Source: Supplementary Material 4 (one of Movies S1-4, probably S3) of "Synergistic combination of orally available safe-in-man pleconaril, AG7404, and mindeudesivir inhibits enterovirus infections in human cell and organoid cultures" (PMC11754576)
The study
The authors test three orally available drugs, pleconaril, AG7404 and mindeudesivir, alone and combined, against enteroviruses in human cell lines and organoids.

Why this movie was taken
It belongs to a set recording the contractile activity of heart organoids made from human induced pluripotent stem cells and differentiated for 53 days. Organoids were placed one per well, given drugs or vehicle, then coxsackievirus B5 or mock, and filmed after 72 h. The caption and frames do not say which treatment this file shows, so whether the organoid is infected or drug-treated is unsure. Single panel, brightfield, 10x objective, colour camera; no fluorescent marker, so colours report nothing specific. The large rounded body is presumably the organoid. No clock or scale bar in the frames; frame interval not stated.

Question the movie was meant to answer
Does the heart organoid move during the recording, and if so, where, how strongly and with what rhythm?

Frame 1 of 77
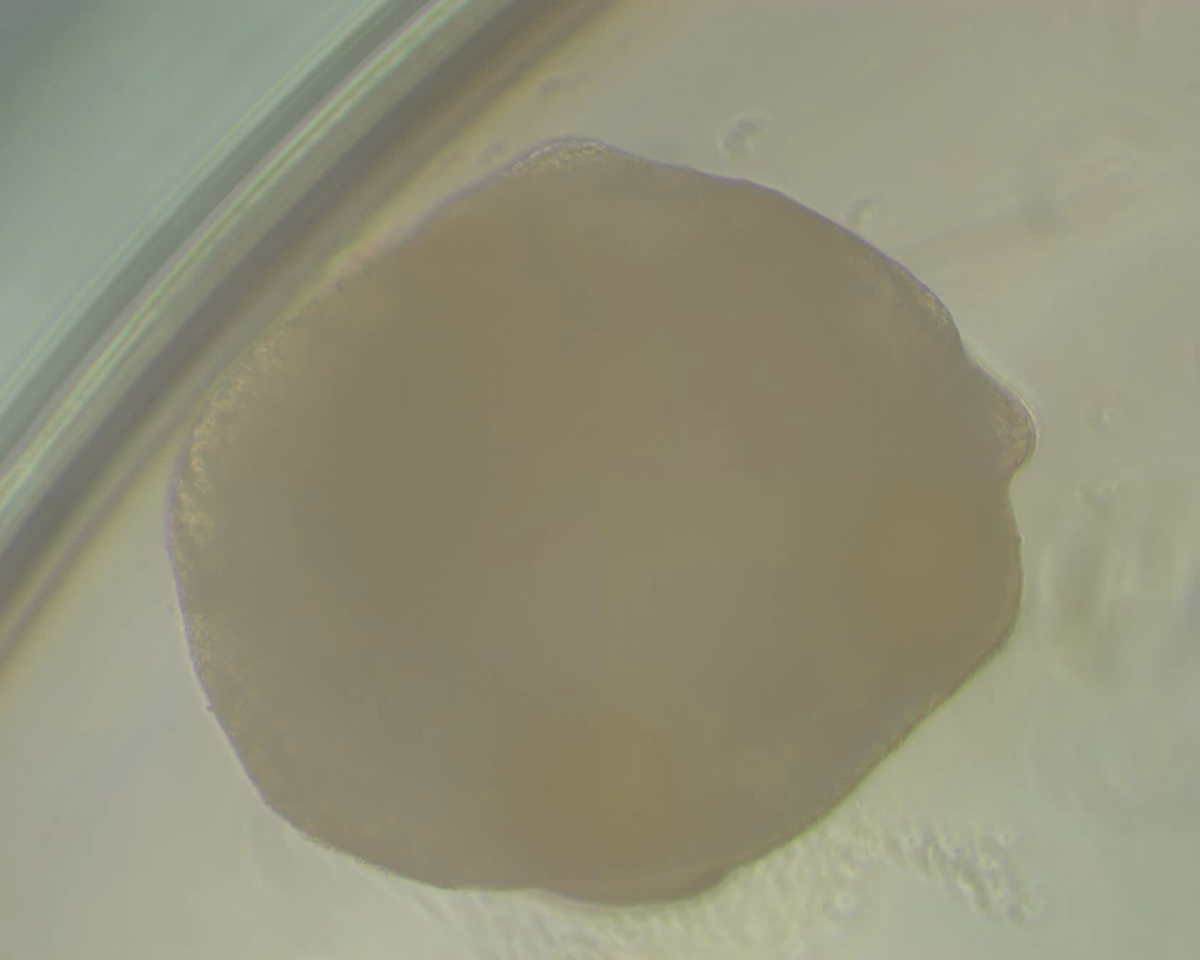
The system is a 53-day human heart organoid, a dense ball of stem-cell-derived tissue in which cardiomyocytes normally contract spontaneously. In such tissue, pacemaker-like cells depolarise, gap junctions pass the excitation on, and calcium entry triggers further release from the sarcoplasmic reticulum, so that sarcomeres shorten and pull on their neighbours and the outer layer together. Rhythm therefore reports pacemaking and coupling, while the reach of the motion reports how much working muscle is connected.

Coxsackievirus B5 can enter cardiomyocytes through CAR, and enteroviral proteases shut down host translation and, in work on the related B3 virus, cleave dystrophin. The drugs attack successive steps: pleconaril the capsid, AG7404 the 3C protease and mindeudesivir the polymerase. Beating at 72 h is thus a functional readout of damage or protection, though this organoid's treatment is unknown.

For now the organoid is a cohesive mass with a mostly smooth, continuous border and one small bud, too thick for light to resolve its interior cells. Granular material lies beside one edge, perhaps shed cells, but it cannot be assigned to infection. The intact outline argues against gross disintegration, yet proves neither viability nor contraction; one frame cannot show whether the muscle is relaxed, contracted or silent.

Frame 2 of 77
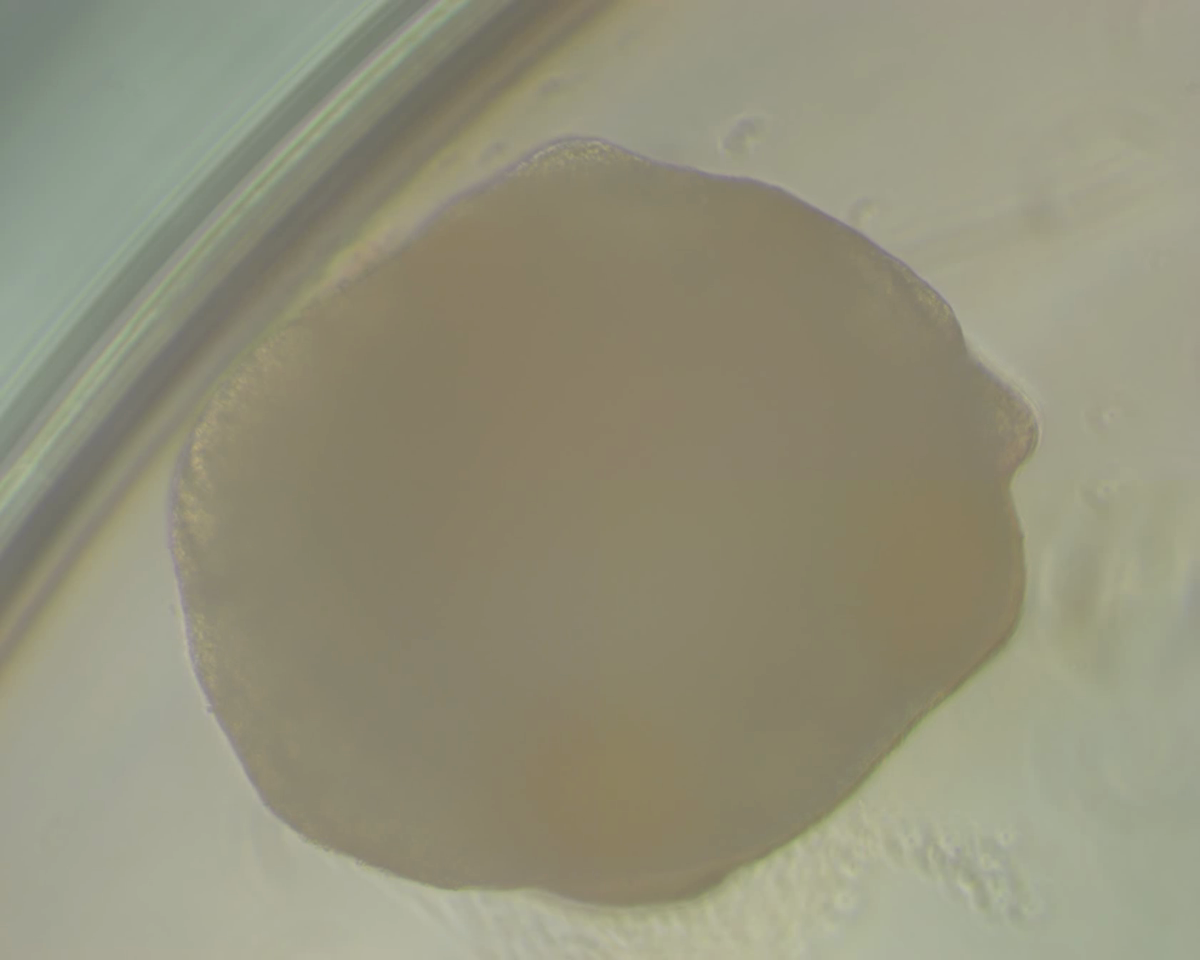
The organoid has begun to move. The bud, the wall below it and the shoulder above it shift outward by about 0.4 percent of the organoid's width, and the granular cap on the upper border slides toward the bud by about 0.5 percent. The opposite flank edges inward by half as much and the lower border barely moves, while debris outside the organoid holds its place, so this is tissue motion rather than stage drift and no uniform swelling.

Such a coordinated shift could be the start of a beat: cardiomyocytes shorten somewhere in the mass and squeeze a nearly incompressible tissue, pushing this side outward, since muscle in an organoid has no single orientation. It could equally be the relaxation of a beat, as calcium returns to the sarcoplasmic reticulum, cross-bridges detach and stretched matrix and titin recoil. One step cannot choose between these, or exclude passive settling. A return of the wall followed by repeats would establish beating; so far rhythm and treatment effect remain unreadable.

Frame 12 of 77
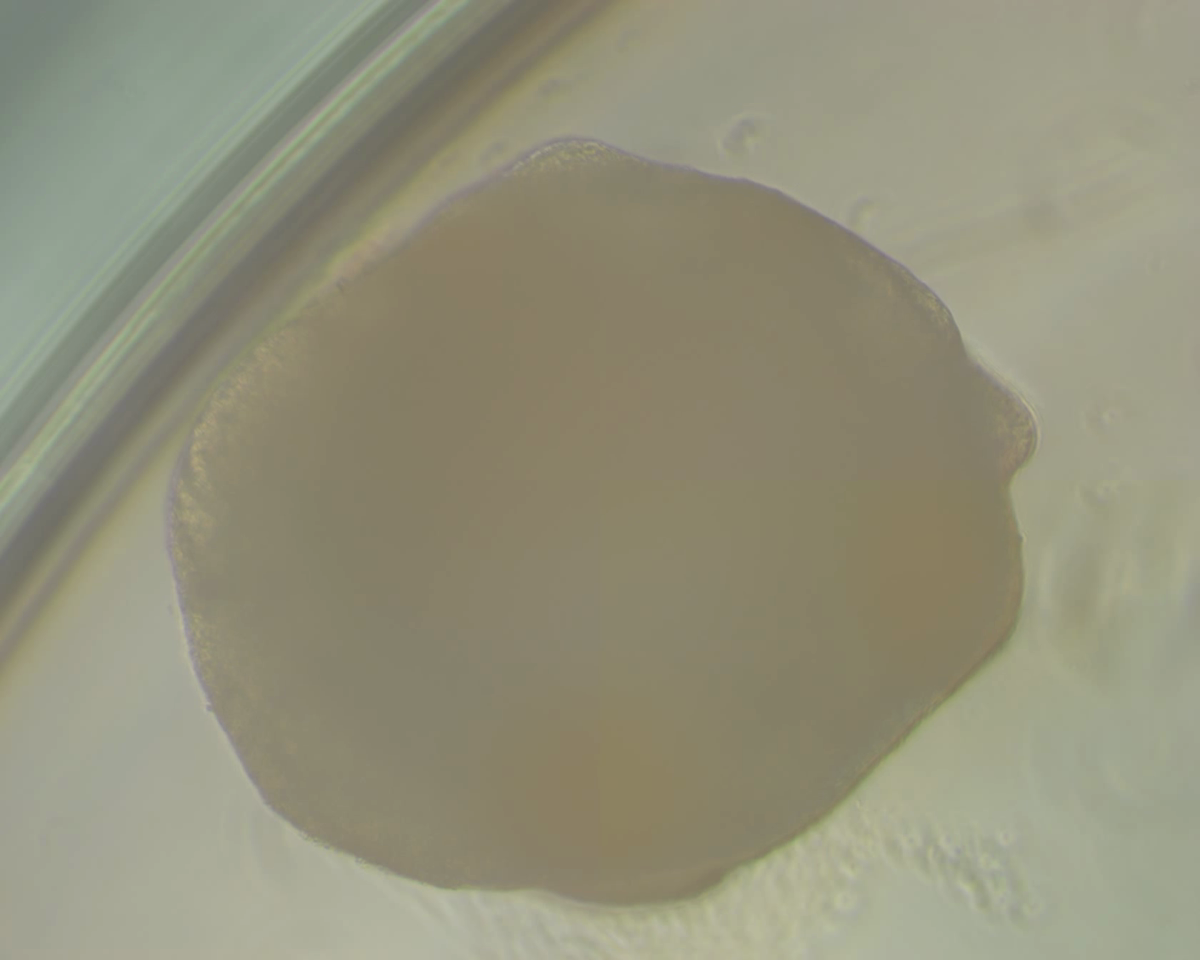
The organoid is beating. The outward stroke begun at frame 2 peaks at frame 3, the wall below the bud is back in by frames 5 to 6 and rests there through frame 8, and a second stroke starts at frame 9, peaks at frame 10 and is about three quarters undone at frame 12. The small step in that wall is clearest in the drawn-in state. Debris beyond the organoid holds still, so this return and repeat rules out slow settling.

At the peak the wall and bud have moved by about 0.7 percent of the organoid's width and the cap has slid toward the bud by over 0.5 percent. The opposite flank moves inward by only about a third as much, the lower border moves outward slightly, and the visible outline grows by about 0.6 percent in area. The mass is thus both sheared toward the bud and slightly spread, as expected if a group of coupled cardiomyocytes shortens off-centre, perhaps partly in depth, and displaces passive tissue. Two strokes about 7 frames apart suggest pacing but cannot yet establish regularity, and the treatment remains unknown.

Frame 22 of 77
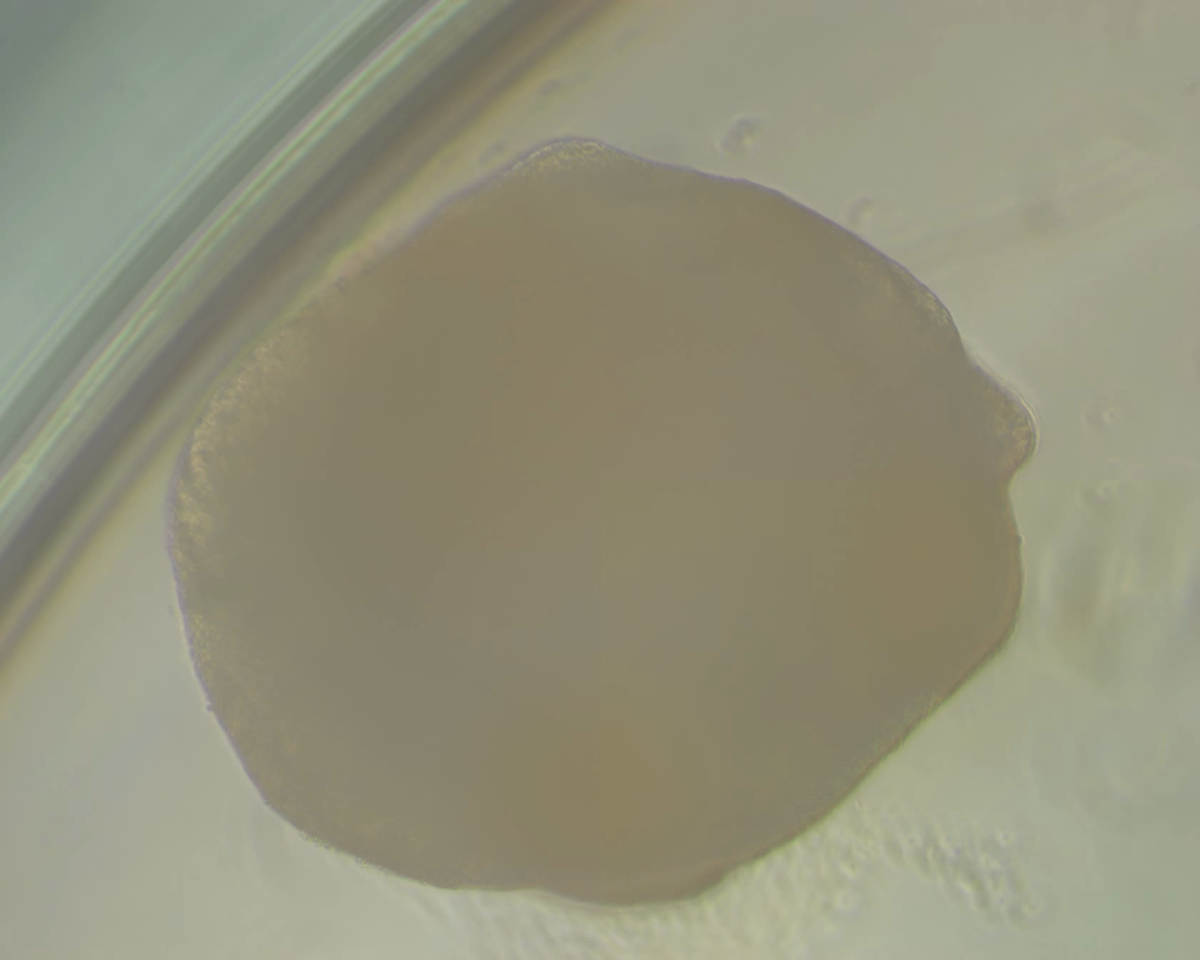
The organoid completed a third beat of the same size. The wall below the bud finishes drawing in by frames 14 to 15, starts out at frame 16, is outward at frames 17 to 18, and is mostly back by frames 19 to 20. It rests drawn in at frame 22, with its small step visible again and the shoulder above the bud slightly farther in than at frame 12. With peaks near frames 3, 10 and 17 to 18, the spacing is about 7.3 frames with no missed or extra beat, as expected if one pacemaker region sets the rhythm.

The excursion is about 0.7 percent of the organoid's width at the wall and bud, with the upper shoulder and granular cap moving by about 0.5 percent, so the upper and bud-side tissue moves while the lower border stays steadier. Little working muscle may be shortening, or stiff non-contractile tissue may absorb its force. Which direction is active contraction remains unclear: an inward pull near the bud or an outward push from elsewhere would both fit. Neither infection nor drug effect can be inferred.

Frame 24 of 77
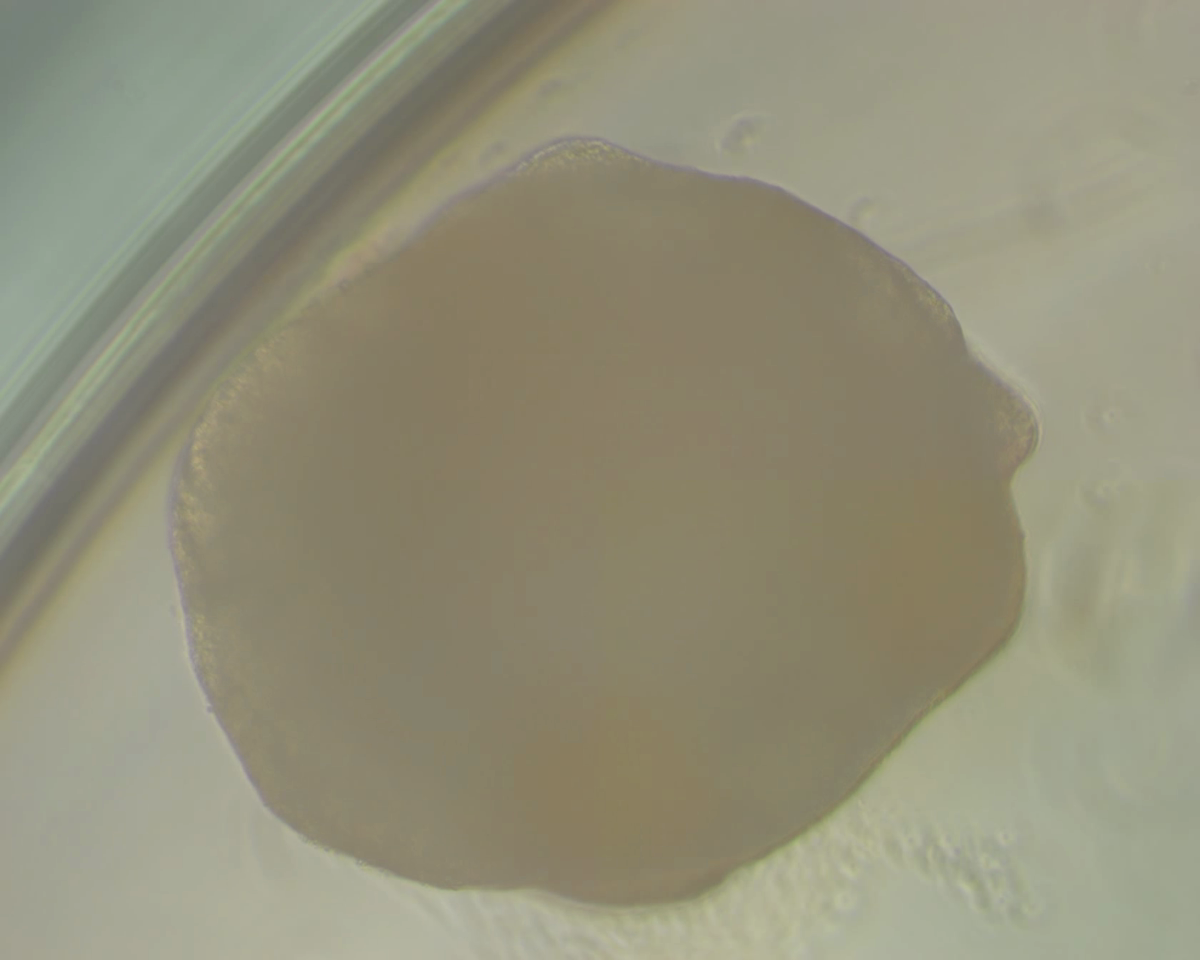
The organoid has begun a fourth outward stroke. Its bud-side wall is practically still at frame 23, then shifts outward by nearly half a percent of the organoid's width by frame 24, while outside debris holds still. Coming after peaks near frames 3, 10 and 17 to 18, this is on time for a spacing of about 7.3 frames, as expected if one pacemaker region drives the coupled muscle.

The bud, the shoulder above it and the granular cap on the upper border move toward the bud side, the cap already by a little over half a percent. The opposite flank follows inward by about 0.2 percent, while the lower border barely moves. The upper tissue therefore shears over a steadier base, perhaps where it rests on the well, rather than the mass shrinking as a whole.

The abrupt outward step, from rest to most of the stroke in one frame, favours this as the active contraction, since cardiomyocytes usually shorten faster than they relax; a relaxation reading of the frame 2 step is then less likely.

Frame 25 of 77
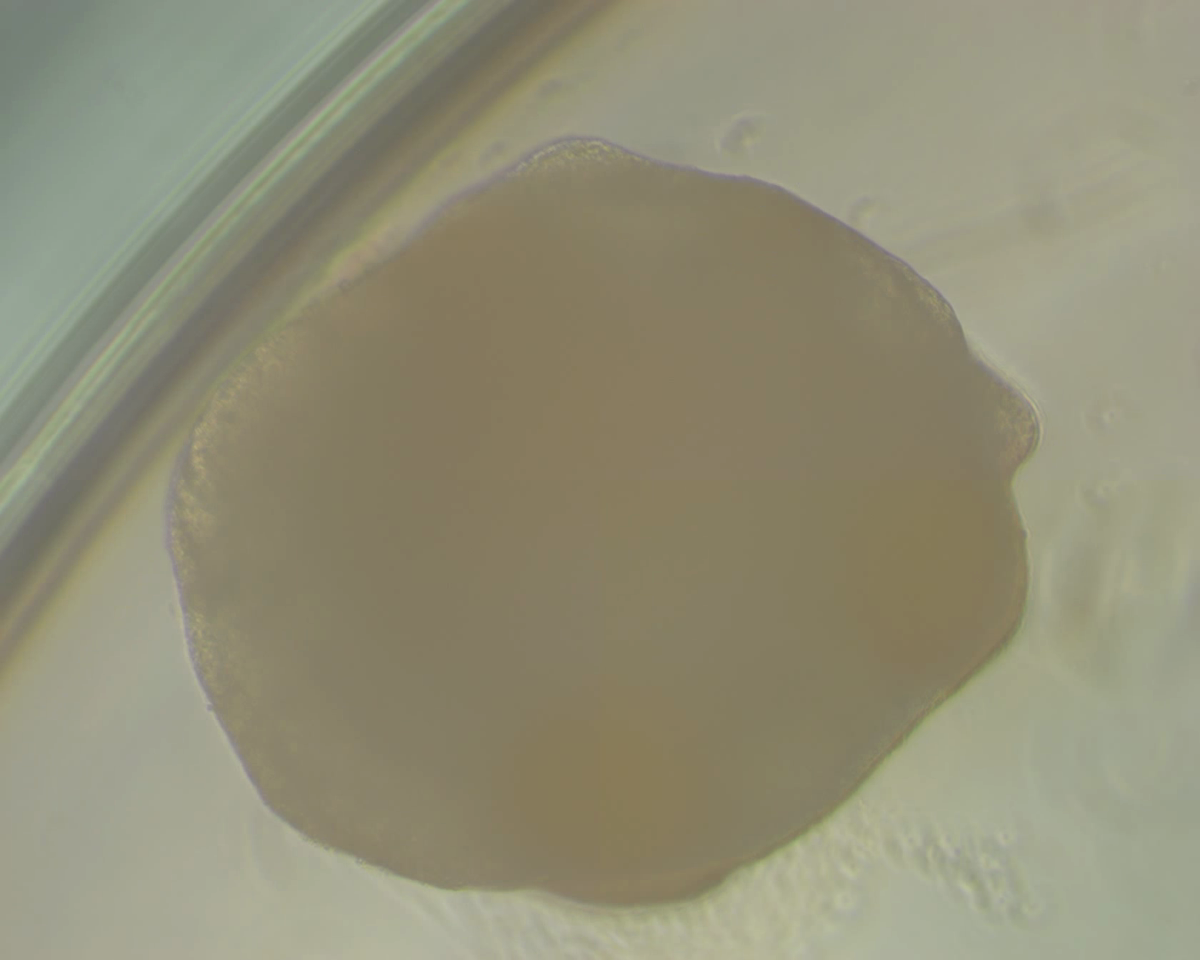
The organoid reaches the peak of its fourth outward stroke. The bud and the wall below it move farther out by about 0.2 percent of the organoid's width, and the small step in the wall smooths away as at earlier peaks. The granular cap does not advance further, and the lower border shifts only a trace. The wall's stroke therefore takes about two frames from rest to peak.

The opposite flank, which had moved inward at frame 24, is already sliding back out, by about 0.1 percent. The far side thus reached its extreme before the bud side did, and the organoid's outline is now at its widest for this beat, about 0.6 percent larger in area than at rest. This may reflect contraction or its mechanical pull crossing the tissue from the far side toward the bud; alternatively the far flank may be pulled first and then pushed back as the whole mass spreads. Cardiomyocytes shortening in depth could squeeze the nearly incompressible tissue sideways, giving the larger outline. The darker tone inside the organoid is not tied to the beat, since earlier strokes lacked it. Treatment cannot be inferred.

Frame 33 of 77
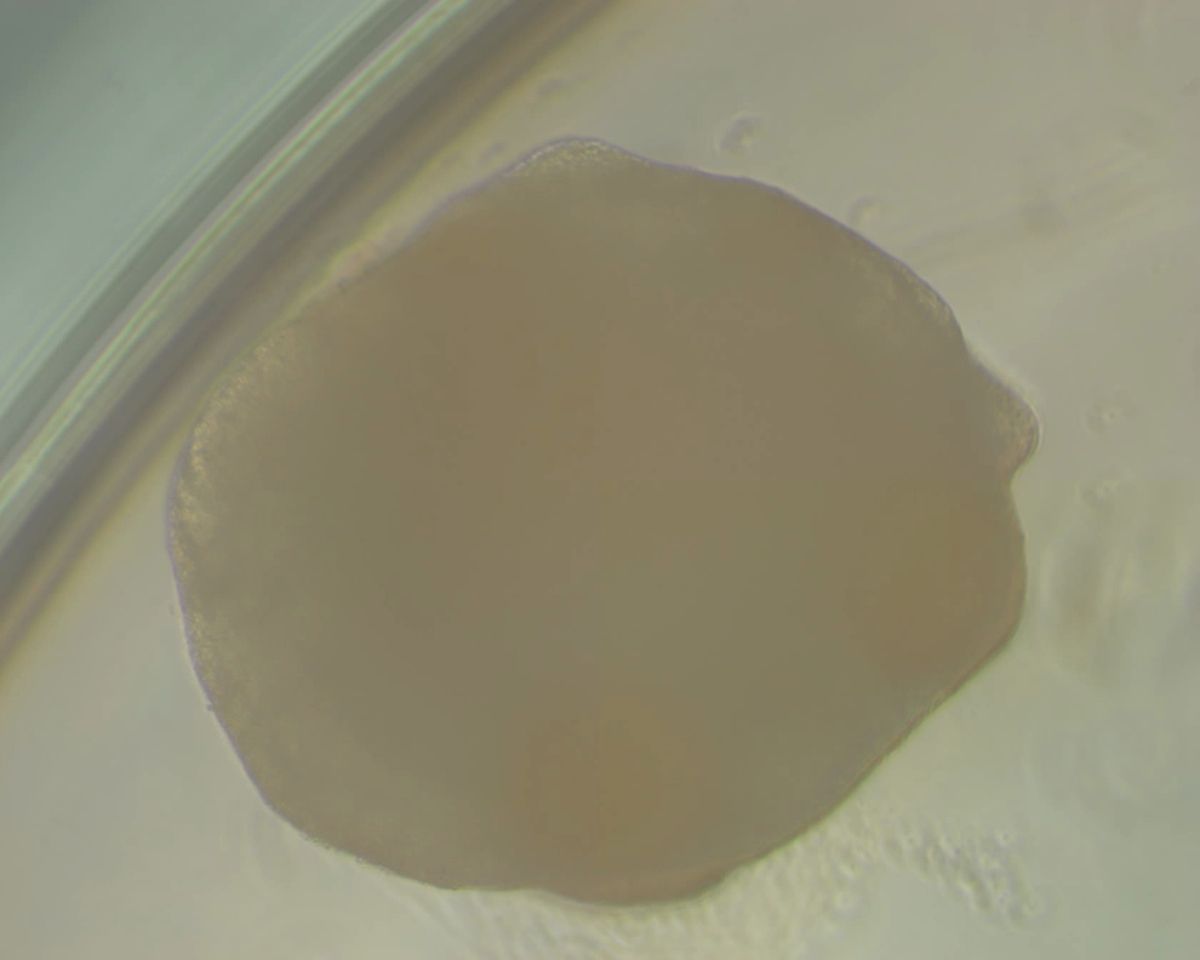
The organoid completed its return from the fourth beat, made a fifth stroke and is already drawing back. The wall below the bud recovers most of its excursion by frame 27 and creeps the rest of the way in by frames 28 to 30, with the bud following. It starts out at frame 31, peaks at frame 32, and by frame 33 has given back about 0.3 of its 0.7 percent of the organoid's width. The granular cap and shoulder are likewise receding.

Peaks now fall near frames 3, 10, 17 to 18, 25 and 32. This confirms a spacing of about 7.3 frames and favours one dominant pacemaker region driving the same coupled muscle each time, though without a frame interval it gives no beat rate.

The outward movement takes about two frames, whereas the inward one is quick at first and then tails off over three more, as expected if outward is contraction and inward is relaxation. The opposite flank again moves inward early, at frame 31, before the bud side peaks, and the outline again widens by about 0.6 percent in area. Treatment cannot be inferred.

